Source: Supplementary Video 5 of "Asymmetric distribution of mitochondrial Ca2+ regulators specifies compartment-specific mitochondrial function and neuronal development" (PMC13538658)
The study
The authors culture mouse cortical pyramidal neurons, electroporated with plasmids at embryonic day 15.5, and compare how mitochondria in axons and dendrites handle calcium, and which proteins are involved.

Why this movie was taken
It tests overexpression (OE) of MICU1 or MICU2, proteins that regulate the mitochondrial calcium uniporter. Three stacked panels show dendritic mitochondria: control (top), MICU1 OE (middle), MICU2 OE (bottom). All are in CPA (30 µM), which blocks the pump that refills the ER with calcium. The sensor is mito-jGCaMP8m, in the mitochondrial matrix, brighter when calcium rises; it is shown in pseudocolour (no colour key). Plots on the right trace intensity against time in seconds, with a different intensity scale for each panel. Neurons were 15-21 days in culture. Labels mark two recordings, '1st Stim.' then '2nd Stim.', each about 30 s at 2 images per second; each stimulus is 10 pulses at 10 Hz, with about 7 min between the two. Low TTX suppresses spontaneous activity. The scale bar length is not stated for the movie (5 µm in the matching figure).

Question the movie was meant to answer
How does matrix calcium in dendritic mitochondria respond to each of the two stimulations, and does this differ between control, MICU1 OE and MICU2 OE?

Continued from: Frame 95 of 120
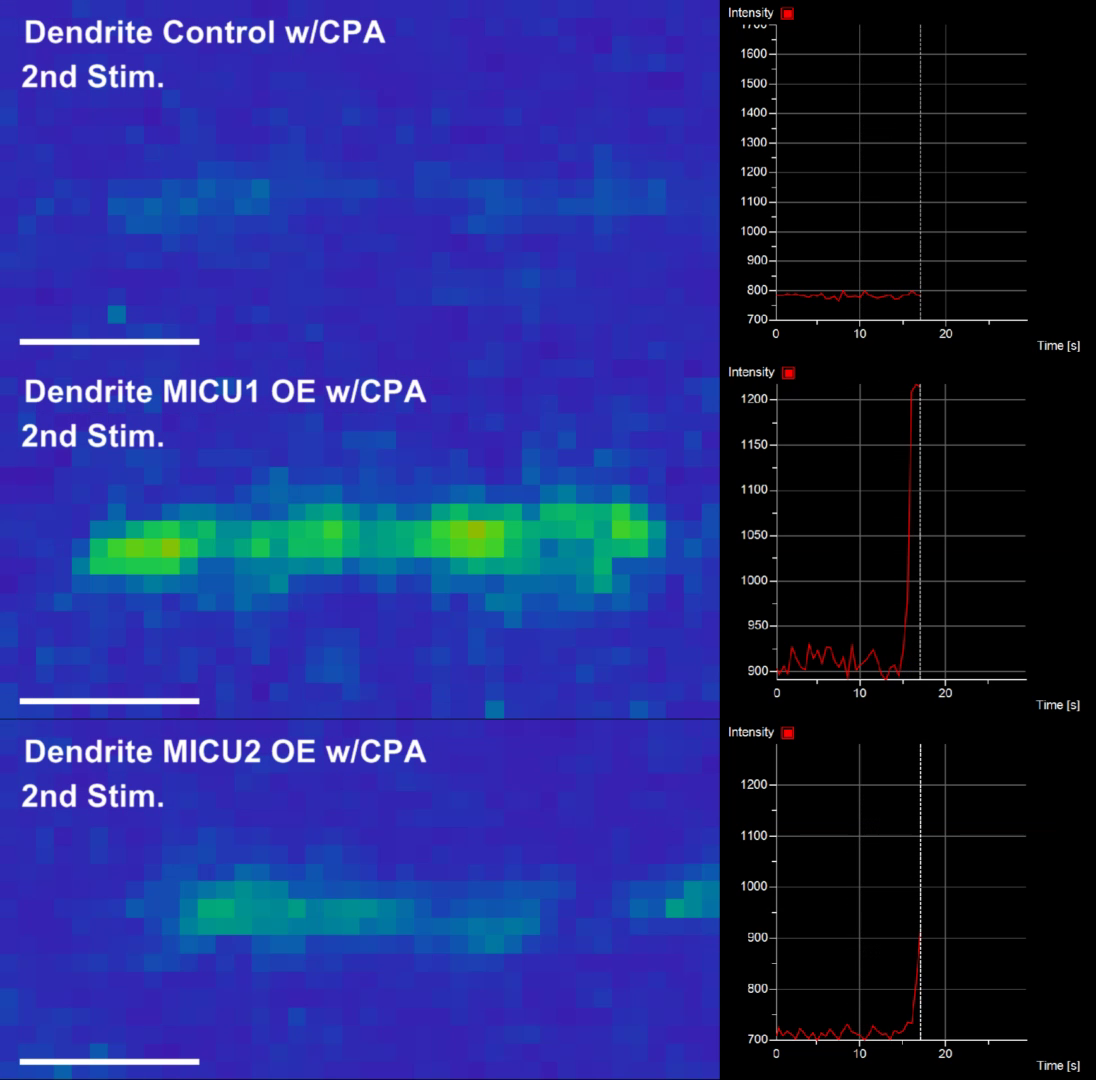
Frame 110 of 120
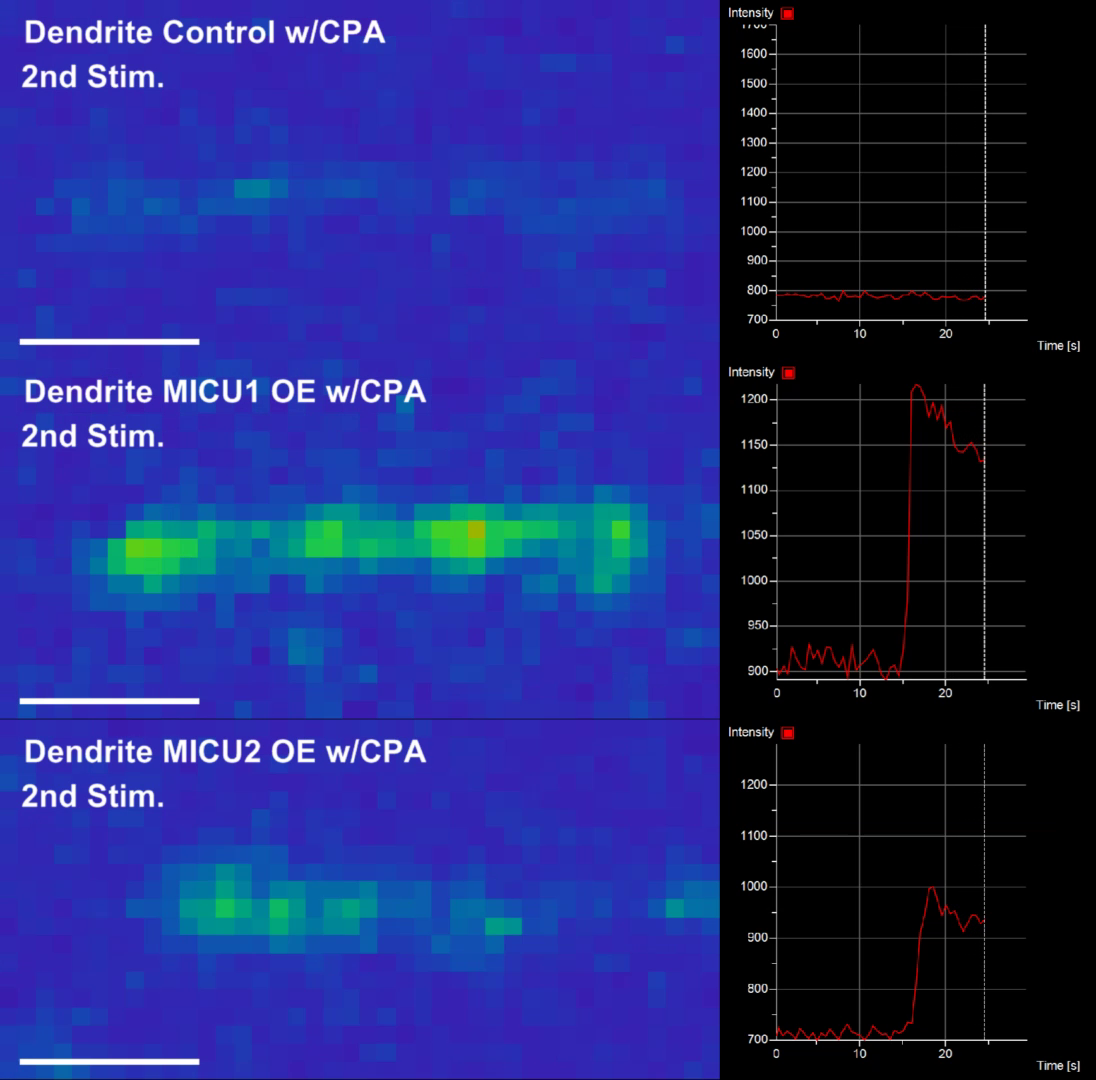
The control mitochondria have not responded to the second train at all: mito-jGCaMP8m stays near 775 to 795 through 24.5 s, about 9 s after MICU1 OE began to rise, so a merely delayed uptake is now unlikely. Their uniporter probably met too little calcium to open. In companion recordings from this study, another dendrite in CPA also answered only its first train, while a dendrite without CPA and an axon in CPA answered both. That makes chance spike failure in this one dendrite less likely, although failed spiking or lost matrix potential is not excluded.

MICU2 OE mitochondria keep loading until about 18.5 s, reaching roughly 1000, a rise of about 290 against 550 in the first train. MICU1 OE had already peaked near 1215 by about 17 s. Because this late peak, with its quick partial fall, repeats the first train, my reading of it as a brief excursion looks less likely. Slower loading seems real in this dendrite, but the companion dendrite without CPA or extra MICU2 peaked about 5 s after its first train, so local calcium handling may explain it as well as MICU2.

Both loads are now slowly exported, to about 1130 with MICU1 OE and 930 with MICU2 OE, each losing roughly a quarter of its rise. MICU1 OE clears a larger fraction than in the first train, which further weakens the idea that extra MICU1 sustains entry.

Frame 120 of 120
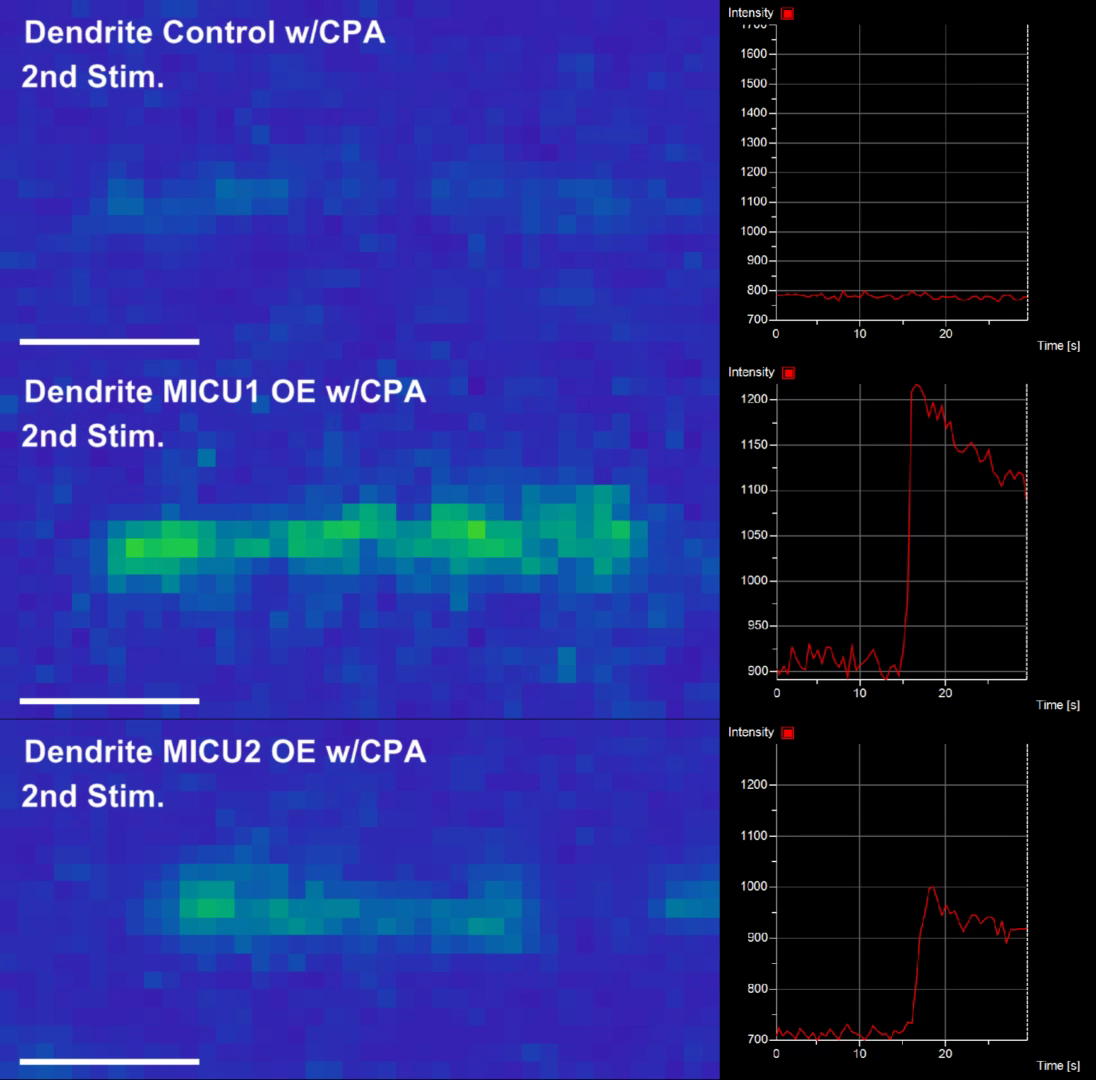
The MICU1 OE mitochondria keep exporting calcium, while clearance with MICU2 OE has become very slow and control mitochondria stay at rest to the end, so the missing control response is not a late one. Mito-jGCaMP8m falls to about 1115 with MICU1 OE, with a last sample near 1090 that may be noise. Roughly a third of its rise is lost, against under a fifth by the end of the first recording. Less residual uniporter entry could explain this, if the cytosol cleared sooner after the second train. It need not involve MICU1: a companion dendrite without overexpression or CPA also cleared a larger fraction after its second train. MICU2 OE eases only from about 930 to 920, its brief dip near 27 s being noise, and has lost just over a quarter.

The second rise was thus about 70% of the first with MICU1 OE, half with MICU2 OE and absent in control. Both proteins probably help the uniporter respond when CPA has limited the ER's contribution, MICU2 more slowly. However, ER and cytosolic calcium are not shown, and one dendrite each cannot exclude failed spiking in control, although a companion CPA dendrite failed in the same way.

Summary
Dendritic mitochondria take up calcium through the uniporter when spikes raise calcium in the dendrite, then export it slowly. In the first recording, matrix calcium stayed at rest for 15 s in all three dendrites. It then rose steeply with the pulse train: mito-jGCaMP8m gained about 800 units in control and 440 with MICU1 OE by 16.5 s, and 550 with MICU2 OE by 18 s. Export was far slower than loading, so all three were still well above rest at 30 s, although one end of the control mitochondria faded early, probably by leaving focus.

During the unfilmed 7 min, control and MICU2 OE returned to rest, while MICU1 OE settled about 80 units higher. The second train produced no detectable rise in control. MICU1 OE gained about 300 units by 16.5-17 s, and MICU2 OE about 290 by 18.5 s. Probably, CPA had kept the ER from refilling, leaving a smaller calcium signal that only mitochondria with extra MICU1 or MICU2 took up. ER and cytosolic calcium were not shown.

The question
All three dendrites respond to the first stimulation (frames 33-38). To the second, control mitochondria do not respond, MICU1 OE reaches about 70% of its first rise, and MICU2 OE about half, peaking later (frames 93-120). Either protein therefore accompanies a preserved second response in CPA.

The movie answers partly. The responses in these dendrites are clear, but there is one dendrite per condition, raw intensities cannot be compared directly between dendrites, and failed spiking or lost matrix potential in control is not excluded. This movie has no recording without CPA. The study's companion movies supply one: a dendrite without CPA answered both trains, another in CPA only the first, and a control axon in CPA both. These support a CPA effect on dendrites, again with one example each. How the proteins preserve uptake is not shown.

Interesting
1. MICU2 OE mitochondria peaked 1.5-2 s after MICU1 OE in both trains. Their second rise began with a small step during the train but steepened later than in the first. A higher uniporter threshold, as MICU1-MICU2 heterodimers set in other work (PMC7055370), or slower local cytosolic calcium could explain this. The delay is clear in this dendrite, but a companion dendrite without CPA or extra MICU2 peaked even later in its first train, and an axon with MICU2 OE peaked promptly, so the cause is uncertain. Imaging cytosolic and matrix calcium together, faster and in more dendrites, would separate them.

2. MICU1 OE mitochondria held a raised, flat baseline before the second train. More resting entry is possible, although MICU1 should limit it. The line was nearly twice as bright above background without narrowing, which argues against a simple focus shift; matrix pH changes could also brighten the sensor. Confidence is low. A reference matrix fluorophore, a matrix pH sensor and uniporter block would test this.

3. MICU1 OE mitochondria lost about a third of their second rise in 13 s, against under a fifth of the first. Shorter residual entry or faster export is possible, but a companion dendrite without overexpression or CPA showed the same trend, so it may not depend on MICU1. The shifted baseline and sensor nonlinearity also keep confidence low. A companion movie reports that NCLX knockdown does not affect dendritic release, so testing other exporters, with cytosolic calcium recorded, would be the informative repeat.

